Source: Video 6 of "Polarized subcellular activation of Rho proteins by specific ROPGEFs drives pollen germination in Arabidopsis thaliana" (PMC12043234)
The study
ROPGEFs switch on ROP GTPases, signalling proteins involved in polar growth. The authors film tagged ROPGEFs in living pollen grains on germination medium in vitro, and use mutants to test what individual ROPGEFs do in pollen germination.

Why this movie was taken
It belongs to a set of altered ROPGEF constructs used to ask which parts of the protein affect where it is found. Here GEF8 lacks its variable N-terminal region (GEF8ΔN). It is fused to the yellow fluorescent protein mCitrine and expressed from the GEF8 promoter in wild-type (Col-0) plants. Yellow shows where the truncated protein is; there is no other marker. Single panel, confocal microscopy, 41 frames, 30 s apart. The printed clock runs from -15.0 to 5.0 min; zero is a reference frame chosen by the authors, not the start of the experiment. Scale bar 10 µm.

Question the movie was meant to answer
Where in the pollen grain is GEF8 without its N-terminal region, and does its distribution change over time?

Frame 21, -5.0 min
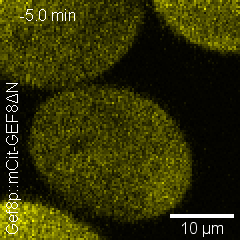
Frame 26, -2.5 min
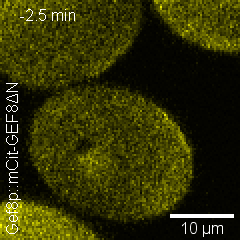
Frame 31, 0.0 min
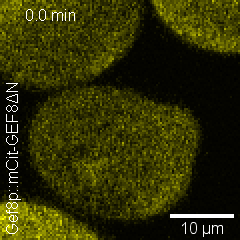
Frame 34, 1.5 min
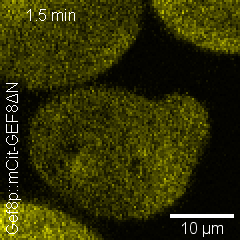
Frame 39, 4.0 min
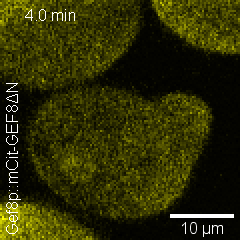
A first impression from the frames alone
The cortical GEF8ΔN strip appears about 3 min before emergence and is lost just before the wall yields. Seen: no edge excess at -4 min; a thin strip at -3 min, roughly 1.6 times the cytoplasm beneath it by the notes; it slides toward the grain end until -1 min, is almost gone at -0.5 min, and the bulge is out at 0 min. The bulge base covers the stretch the strip had visited. Known: ROPGEFs activate ROPs at polar plasma membrane domains. Inference: the N-terminal region is not needed for this late recruitment, and recruitment may be a pulse that ends when growth starts rather than a domain that grows into the tip. Release by ROP feedback, dilution by new membrane, or tilting of the edge at the first swelling could all explain the loss.

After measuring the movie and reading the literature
GEF8ΔN membrane strip fades as pollen tube emerges
In one filmed grain, a shortened pollen-activating protein gathers in a thin strip at the grain edge about three minutes before the tube bulges out there, and fades as the edge begins to swell; the source paper already describes and plots such transient, drifting strips.

What cannot be tested here comes first: there is one GEF8ΔN grain, one optical plane and no membrane marker, so the cause of the strip's loss stays open.

Before an Arabidopsis pollen grain puts out a tube, GEF8 gathers briefly at the membrane where the tube will form. In this movie GEF8 without its N-terminus does so too. A thin bright strip appears on the right-hand shoulder at -3.0 min: edge/cytoplasm 1.72 against a quiet level of 0.89 +/- 0.10, with a neighbouring arc unchanged. It stays at 1.46-1.62 until -1.0, weakens to 1.30 at -0.5 and is not detectable at 0.0. The bulge (12-56 degrees) covers most of the stretch it visited (3-59 degrees). A coarser measurement supports the appearance but puts most later frames within its noise.

Three parts of the first reading need correction. The strip drifts toward the grain end only until -1.5 min and then turns back. At -0.5 min it is weaker, not nearly gone, and the edge has already moved out by 0.4-0.7 um, so loss accompanies the first yielding rather than preceding it. And it is not the only event: the same cortex carried a strip from -15 to -10.5 min, and probably briefly at -6.5 min. Loss therefore does not require growth.

Among four other GEF movies, one (GEF11) shows a near twin, 2.37 at -3.0 min decaying to about 1.4 by emergence. Full-length GEF8 has an early strip and a doubtful late one; GEF9ΔN has strips but no bulge in plane. GEF8ΔC has no sustained strip over the germination sector, although a noisier method shows a brief unexplained band beside it. Against the pulse idea, the active-ROP reporter strip in its own grain is still present at 0 min.

The best account is one visit of the transient, drifting GEF domain, which does not need the N-terminus. Release, dilution and tilt all remain possible for its disappearance.

The paper already reports transient accumulation, loss, reappearance, lateral drift, and 70% of 10 ΔN grains polarised. Two of the S6A ΔN traces are high just before emergence and fall at zero; another rises after it. One caution: by eye, Fig 3C's 00:00 panel matches this movie's -3.0 min frame and its 05:00 panel the 0.0 min frame, so the two clocks appear to disagree. A similar vesicle pulse was published in 2015. The finding is real but ordinary.

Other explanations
(1) Focus or tilt. For the appearance, 5%: only one arc brightens while the control arc and outline stay constant. As main cause of the final loss, about 30%: the edge moves 0.4-0.7 um at -0.5 and 1.5-2.7 um at 0; my edge-width test was too noisy to exclude it (2-6 px). (2) Dilution by new membrane, about 25-30% as main cause of loss: for, large expansion from -0.5 to 0; against, GEF11 fades from -2.5 min before its bulge. (3) Release, for example by ROP feedback, about 35-40%: for, the earlier strip is lost with no shape change; against, the CRIB4 grain keeps its strip (different grain). (4) Vesicles under the membrane rather than recruited protein, 10-15%: similar timing to ARO1-GFP, but the strip is a few pixels thin; untested. (5) Noise, <1% for -3.0 min; higher for the -6.5 min event (perhaps 15%).

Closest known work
Nearest: PMC12043234 (source, opened): same phenomenon, transient, drifting, biphasic accumulation, kept in ΔN. Left as new: only the frame-level timing of loss relative to first swelling in this one grain. PMC4404733 (passages opened): ARO1-GFP vesicles peak transiently under the future germination site, in two thirds of grains 6-3 min before germination, two peaks in half; differs in being a vesicle-linked marker that accumulates in the bulge. Abstracts/openings seen only, not opened: PMC3871813 (PRK2 recruits RopGEF12), PMC6030205 (endocytosis removes active ROP1 in pollen tubes), PMC10569529 and PMC6070293 (yeast polarity patches that form, vanish and move).

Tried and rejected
Early masks were disturbed by neighbouring grain and scale-bar text (false band near -40 deg, radius jumps above 75 deg). Coarse kymograph: noisier, only -3.0 min clearly above null in the late window, and an unexplained 1.49-1.74 band in the GEF8ΔC control at 12-24 deg, -10 to -9 min; the narrower local-edge measure over 20-105 deg gave 1.02-1.09 there, but its sector starts at 20 deg, so it does not fully cover the band. I had no calls left to settle it. Local-edge measure missed GEF11's late strip (0.97-1.05 from -3.0 to -0.5) because the neighbouring grain pulled the contour outward by up to 8 px; it is obvious by eye and recovered with a fixed edge (2.37). Edge-width focus test inconclusive. Scale-bar count failed; scale read from the printed bar, about 64 px per 10 um.

